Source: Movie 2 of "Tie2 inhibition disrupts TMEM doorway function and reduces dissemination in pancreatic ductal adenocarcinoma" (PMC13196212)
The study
The authors image pancreatic ductal adenocarcinoma in living, anaesthetised mice through a stabilised pancreatic window, using multiphoton microscopy (960 nm excitation, 25x objective), to study tumour blood vessels, macrophages and tumour cells.

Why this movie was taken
To view vessels and macrophages together in a tumour. The mice are MacBlue (Csf1r-GAL4-VP16/UAS-ECFP), with an orthotopic tumour of YFP-labelled cells (probably KPCY T-low; C-EMT 3077 in Rag2-knockout hosts if this is Movie 3). No drug treatment is stated. Green: YFP tumour cells. Blue to cyan: CFP macrophages (CFP is detected in both the blue and green channels). Red: injected 155 kDa TRITC-dextran, a label for blood serum. Single panel, 12 frames; no clock or scale bar is visible in the frames supplied, and the frame interval and scale of this movie are not stated.

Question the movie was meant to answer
How are the dextran signal, macrophages and tumour cells arranged in this region, and does anything change over time?

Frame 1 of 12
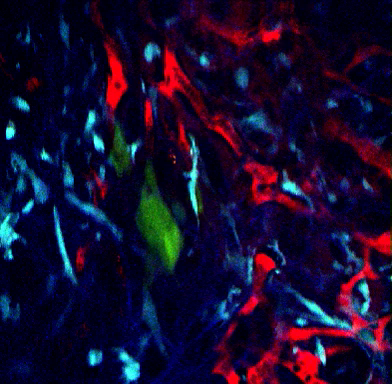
This is the stroma of a living pancreatic tumour, where vessels deliver serum and monocytes, and macrophages settle around vessels and tumour cells. The 155 kDa dextran is large enough to be held mostly inside healthy vessels, so it tests both where serum flows and where leaky tumour vessels let it out. MacBlue CFP marks monocytes and macrophages, and YFP marks tumour cells. The series can show whether serum spreads and whether macrophages move, though one frame shows neither.

At the start, serum is distributed unevenly: dextran fills branching, angular channels on one side of the field and is sparse among the macrophages on the other. The abrupt changes in width suggest irregular vessels, but some patches could be leaked serum pooled between cells. The faint haze around them fits leakage or out-of-focus signal. Small dark gaps inside the dextran are probably blood cells or other cells excluding it.

Macrophages are numerous and varied, some rounded, others stretched or branched, and several lie against dextran-filled channels, a position suited to contact with vessels or uptake of serum. YFP tumour cells are few here; the largest YFP body is tapered and may be one spindle-shaped cell or several packed together.

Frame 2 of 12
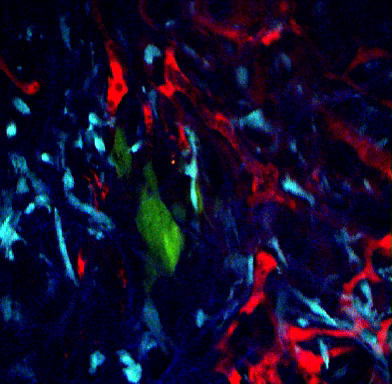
Macrophages are remodelling their shape while the tumour cells hold still. The long macrophage beside the large YFP body has thickened at mid-length and broadened at its upper end. Near the smaller tumour cell, another has become a compact oval, and one beside the diagonal dextran channel now looks broader, with a faint extension toward it. Such changes fit actin-driven probing of the surroundings with little net travel so far. A small rounded CFP cell near the upper channels is no longer seen; it may have moved or left the focal plane.

Dextran has dimmed along much of the diagonal channel, while a narrow channel now joins an isolated patch at the opposite edge. Changing flow or blood-cell packing could do this, but so could a slight depth shift, so this is not evidence of spreading leakage. One dark gap persists inside the dextran-filled patch near the small tumour cell, which favours a stationary cell or stalled blood over freely flowing blood cells there.

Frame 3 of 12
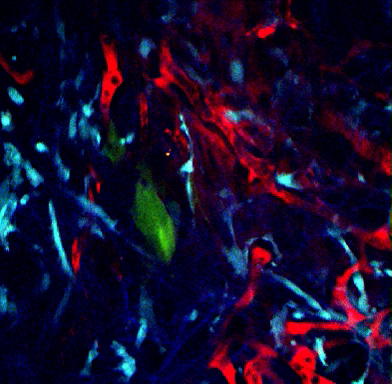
Serum appears to burst out of the diagonal channel. A compact cloud of dextran surrounds its middle stretch, spreading as streaks into the tissue on both sides; between the channel and the long macrophage, dextran rises nearly fourfold, while tissue farther away changes little. The brightest part abuts the macrophage that reached toward the channel last interval. A local opening of the vessel wall, with serum running along gaps between fibres and cells, fits best. Through the same kind of pancreatic window, 155 kDa dextran was seen escaping by such localized, transient openings in KPCY tumours (PMC9198798). The macrophage may have a part in it, but nothing here reports that, and no YFP cell is seen at the spot.

The tissue also slips sideways by about 2% of the field and both YFP cells dim, so the plane has probably changed somewhat. A deeper leaky region coming into view remains possible, and my earlier reading of macrophage remodelling was too firm.

CFP arches around the rounded end of another dextran channel, across a dark gap that may be vessel wall. The macrophage touching the small tumour cell now appears as two rounded bodies. Dark gaps persist in the dextran patch above it.

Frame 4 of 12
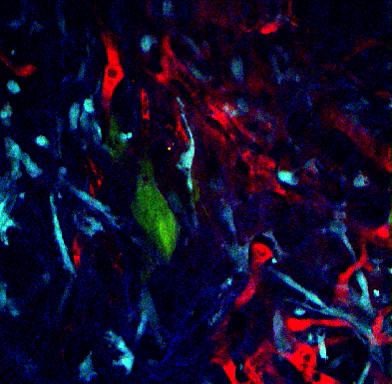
The serum cloud around the diagonal channel begins to clear but is far from gone. Dextran between the channel and the long macrophage falls by about a quarter and its streaks blur, yet it stays well above the level before the burst, and the channel's middle stretch remains bright beside the adjoining macrophage. Closure of a brief opening followed by drainage or dilution would do this, although a further change of plane could contribute.

Elsewhere, vessels and macrophages are interwoven in depth. Where dextran joined the curved channel to the straight one below it, the junction is gone and a long macrophage process runs through the spot, with a thinner strand merging into it. A macrophage draped over or under the junction would look like this if the imaged plane shifted; growth into the gap is possible. Rounded CFP cells appear elsewhere and the YFP body's upper end extends at the same time, which favours some depth change there, so the persistent dark gaps in dextran are weak evidence for stalled blood.

The CFP arch still borders the rounded channel end across a dark rim, supporting a real perivascular position.

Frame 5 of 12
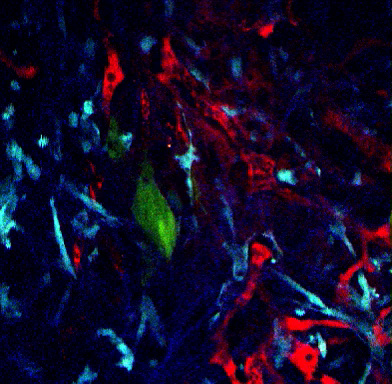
The leaked serum lingers while the tissue around it holds its place. The large YFP body, the straight CFP cell to its left and the straight dextran channel keep nearly the same outlines, so little depth change is needed here, yet the dextran cloud beside the diagonal channel stays about three times its level before the burst. It even rises slightly, which could be a little more serum escaping or only focus.

Against these stable landmarks, the long macrophage beside the YFP body, which lies at the edge of the cloud, broadens into a star with short side arms, and the two rounded bodies touching the small tumour cell become one wedge, favouring a single cell with a changing waist. Actin-driven probing or contact sampling would fit; that leaked serum prompts it is only a guess. A nearby oval CFP cell shortens, but by protrusion, tilt or focus I cannot say.

The macrophage process still crosses the former dextran junction. Serum fills more of a ring around the dark space near the lower vessels, from changed perfusion or a slightly different plane. The round gap in the upper left dextran patch persists, consistent with a stationary cell, not freely flowing blood.

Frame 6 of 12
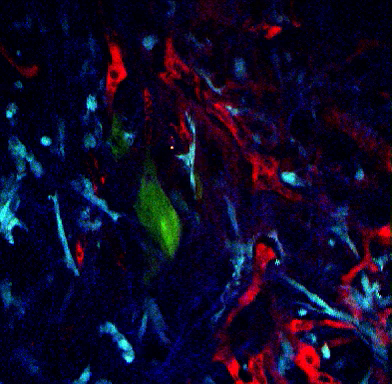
The long macrophage beside the large YFP body is probably redistributing its cell body along its process, pulling in some arms while keeping others. Its star-shaped centre narrows, the arm facing the diagonal channel is lost, and the arm toward the YFP body stays as a sharp point. Its thread-like upper process thickens alongside a small dextran streak. Cytoplasm flowing into a process during actin-driven probing would do this without the cell travelling, as would a slight tilt of the imaged plane.

That second possibility remains serious, because one of two neighbouring rounded CFP cells near the small tumour cell disappears, the wedge touching that cell dims, and the straight dextran channel I called stable now has a gap in it.

The leaked serum beside the diagonal channel resumes clearing: it loses about a third of its signal, and the loss is greatest around the part of the channel where the cloud first appeared, while the ladder-like patch farther along fills in. Serum draining from a closed leak fits better than steady leakage. The round gap in the upper left dextran patch persists, while the gap in the lower patch widens, from a cell excluding dextran or a different slice through it.

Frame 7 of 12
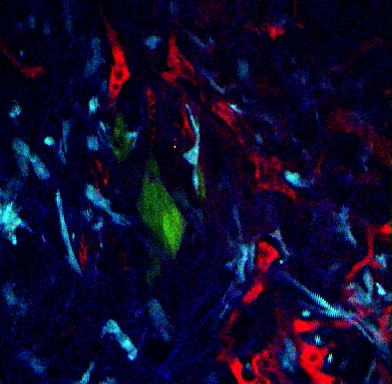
The serum cloud has now cleared: dextran between the diagonal channel and the long macrophage is back to about its level before the burst, and the channel itself dims. A rise within one interval and a return over about four fits a transient vessel opening followed by drainage or dilution, without lasting leakage.

The long macrophage is probably drawing in the side arm that reached toward the large YFP body. I noted that arm as kept; it is now only a blunt corner on a compact, triangular cell centre, while the upper process stays extended along its dextran streak. Retraction after brief contact sampling would fit, with no net travel relative to the YFP cell.

The channel under the CFP arch is nearly pinched off below its rounded end. Packed blood cells or altered flow could do this, as could slight tissue movement, which comb-like edges on the nearby macrophage process indicate.

The upper left dextran patch again shows a second, smaller round gap below the first, as in frame 3. Two cells excluding dextran would fit, or the patch may be a dextran-laden phagocyte with an unlabelled nucleus or vacuoles; in a mouse skin carcinoma only about 10% of tumour macrophages carried MacBlue CFP (PMC4138162).

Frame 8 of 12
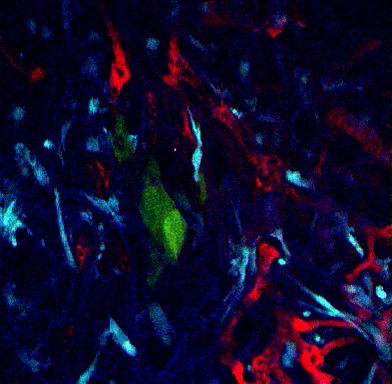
The macrophages keep remodelling between fairly still tumour cells. The long macrophage has lost the last blunt corner facing the large YFP body and is now a smooth spindle, its bulge lower along the same process. Its lower process, which ran beside a thin YFP strand, shortens sharply and leaves most of the strand uncovered. Retraction with cytoplasm shifting within the cell would fit both changes, as would the process tilting out of the plane. The club-shaped macrophage on the other side of the YFP body has thinned at its far end and become broad and forked at the end nearer the tumour cell. Moving the cell body forward behind new protrusions would look like this, but one interval cannot separate migration from tilt or an overlapping neighbour.

Serum again fills the channel under the CFP arch, so last interval's pinch was temporary. The small CFP spot at that channel's rounded end becomes larger and brighter, from a cell arriving or rising into the plane. Dextran also fills side branches around the lower vessels, from resumed flow or slight depth change. The smaller gap in the upper left patch is now only a dark notch at its lower edge while the larger persists, so the smaller may shift or be cut differently.

A sharper edge around the brighter part of the YFP body favours two overlapping tumour cells.

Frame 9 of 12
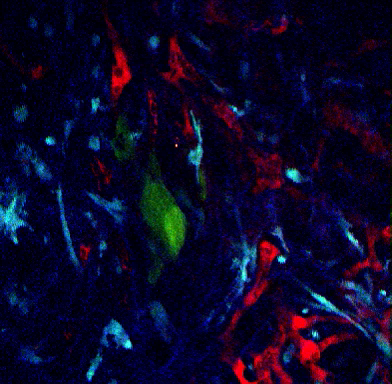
The macrophages are still reshaping in place, and protrusion seems reversible. The long macrophage beside the large YFP body, a smooth spindle one interval ago, now has a lobed bulge on the side facing that body, so my retraction was not a lasting withdrawal; repeated actin-driven probing would fit. Its lower process is now barely seen, and the YFP strand lies almost alone. Below the YFP body, a rod-like macrophage has become a broad hook around a dark space, perhaps wrapping an unlabelled cell or fibre, or joined by a second cell entering the plane. The club-shaped macrophage stays put, giving no support for migration.

Macrophage signal beside the arched channel, on its side nearer the YFP body, grows again into a brighter, longer patch while CFP fades over much of the field. Macrophages gathering along this vessel would do that, as would a tilt bringing them into view.

Serum now fills the channel under the arch more evenly, and dextran replaces the dark centre of a ring in the lower vessels. A blood cell moving on could do this, but comb-like cell edges show tissue motion, so a plane shift is equally plausible. The smaller gap in the upper left patch lies inside it again, keeping several excluding cells or vacuoles possible.

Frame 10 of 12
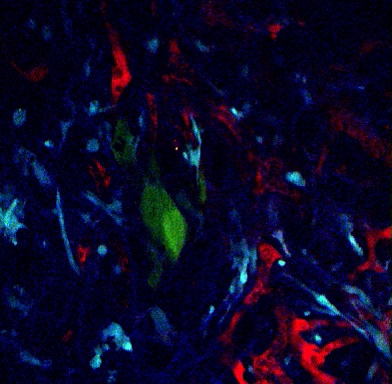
The long macrophage continues its new protrusion toward the large YFP body: the lobe seen last interval has reached further and split into short points, while the rest of the upper process holds its line. Two successive steps in one direction fit actin-driven extension better than random flicker. The hooked macrophage below has become knobbly, its lower limb rounding up, so it may be several clustered cells rather than one wrapping something.

Serum signal has fallen to its lowest so far, about two fifths of the first frame's. Most of the fall lies among the upper vessels, where the central patch and the diagonal channel thin to patchy edges; the lower vessels hold their signal and join neighbouring bright stretches. Dye clearing or bleaching may contribute, but so uneven a loss also needs reduced perfusion above or a gradual tilt or depth drift. CFP cells have dimmed widely too, whereas the large YFP body has lost much less, so no single loss of light explains everything.

Two small CFP cells, one at the arched channel's rounded end and one within the lower vessel loop, stay put outside the dextran, supporting perivascular residence over circulation. Both gaps in the upper left patch remain, and the YFP body's internal edge sharpens again, favouring two tumour cells.

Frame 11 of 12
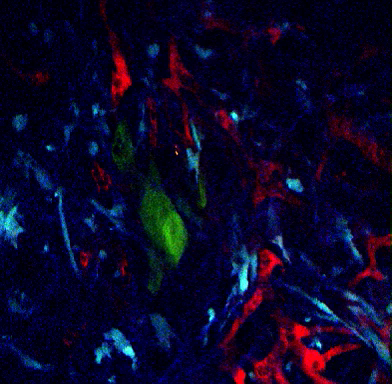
Serum signal partly recovers in the upper vessels while one small CFP cell disappears from the arched channel. Dextran turns the thin upper central patch into a solid, branched shape, but along the diagonal channel only a short stretch beside a macrophage and the patch farther on regain signal, and dextran fades just below the arched channel's rounded end. The whole field is still at only about half of its starting level, so slow dye loss or depth drift is not excluded; the small rebound, shared by the YFP cells, suggests a slight return in depth, with uneven perfusion also possible.

The bright round cell beside that rounded end is gone, which corrects my view that it was resident there; it may have crawled away, been a monocyte passing through, or left the plane. On the channel's other side the macrophage cluster brightens further, so macrophages remain close to this vessel. The CFP cell within the lower vessel loop remains, now with small points.

The long macrophage's split points have merged into a blunt lobe, so its extension did not continue, again consistent with reversible probing. The hooked cluster below changes outline but stays put, while the tumour cells hold their arrangement as the tissue shifts slightly.

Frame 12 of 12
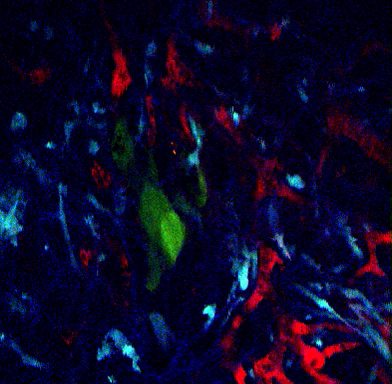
Blood cells may be passing along the channel beside the bright macrophage cluster. Serum closes the gap below the channel's rounded end, while a new break appears farther along, splitting the lower part into beads. A plug of cells moving along would leave this pattern, as would a slight tilt of a winding vessel; the upper central patch turns mottled again, so a plane shift remains possible.

The small macrophage just beyond the cluster broadens from an oval into a hook, while the long macrophage's lobe narrows and its upper process thickens, again suggesting cytoplasm shifting without net travel. The CFP cell in the lower vessel loop stays put.

Inside the large YFP body, a bright cell now stands out sharply against a dimmer one, the strongest support yet for two overlapping tumour cells.

Across the series, the clearest serum event is the burst beside the diagonal channel in frame 3, cleared by frame 7. Overall dextran signal has since fallen to about half, mostly among the upper vessels. Macrophages mostly reshape in place, a cluster has brightened beside the arched channel as CFP fades elsewhere, and tumour cells hold position. Gradual depth drift probably contributes to these slow changes.

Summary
In this living tumour stroma, blood supplies serum and monocytes, and macrophages settle among vessels and tumour cells. The interval is unstated, so times are frame numbers. In frame 1, dextran filled branching, angular structures, probably vessels plus some dextran-laden cells; CFP macrophages were numerous and the few YFP tumour cells elongated. In frame 3 a compact cloud of dextran appeared around the diagonal channel, beside a macrophage touching it. Local extravascular dextran rose nearly fourfold, stayed high through frame 5 and was back to its earlier level by frame 7, as expected of a transient vessel opening. The tissue slipped by about 2% of the field in frame 3, so a change of plane may contribute. By frame 4 a long macrophage process crossed a former dextran junction. From frames 5 to 12, the long macrophage beside the large YFP body kept its position while its side bulge shrank, returned and changed shape, and its lower process was nearly gone by frame 9. CFP brightened beside the arched channel from frame 8, although it faded over much of the field. A small CFP cell at that channel's end, visible from the start and brightest in frames 8 to 10, was gone by frame 11. Total dextran signal fell to about half, mainly among the upper vessels. Tumour cells held position, and frame 12 suggested that the large YFP body is two overlapping cells.

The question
The movie answers the question partly. Arrangement is fairly clear. Dextran structures concentrate on one side, macrophages occur throughout, and some curve closely around dextran (frames 1 and 4). Sparse tumour cells lie between the macrophage-rich and dextran-rich areas, with macrophages close to some of them.

Things do change over time. The best-supported serum event is local escape and clearance beside the diagonal channel (compare frames 2, 3, 5 and 7): it is confined to one spot and fades while nearby landmarks persist. Macrophage reshaping in place is likely (frames 4, 7, 9 and 12), and tumour cells show no clear migration. The slow loss of dextran and of many CFP cells could combine dye clearance, bleaching, perfusion change and gradual depth drift; a single plane cannot separate these, and speeds cannot be given.

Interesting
First, the burst began where a macrophage lay against the vessel. Localized transient openings with rapid clearance have been seen in KPCY tumours with 155 kDa dextran, and may relate to TMEM doorways, where a macrophage, a tumour cell and an endothelial cell touch (PMC9198798). No YFP cell is visible at this spot, so a doorway is not shown. Confidence in leakage is moderate to good. Fast z-stacks, an endothelial label and macrophage depletion would test it.

Second, some dextran "vessels" may be cells that have ingested dextran. The upper left patch is tapered, with a nucleus-like round gap (frames 4, 7 and 9), and a lower patch has a similar gap in frame 12. CFP-negative phagocytes are plausible, since only about 10% of macrophages in a mouse skin carcinoma carried MacBlue CFP (PMC4138162). Confidence is moderate. A nuclear dye and staining for CD206 or F4/80 would test it.

Third, a thin YFP strand lies beside the lower process of the long macrophage in frames 1, 4 and 7, but that process has nearly gone by frame 9 and the strand remains alone through frame 12. This suggests temporary macrophage–tumour-cell contact, or two structures at slightly different depths. Contact is uncertain; z-stacks would decide.

Fourth, faint fibrils in the lower tissue, detected mainly in the short-wavelength channel, may be collagen. Excitation at 960 nm gives second-harmonic light at 480 nm, close to CFP emission. They could guide the elongated cells. Confidence is low to moderate. Retuning the laser, imaging CFP-negative mice and staining collagen would separate fibres from macrophage processes.

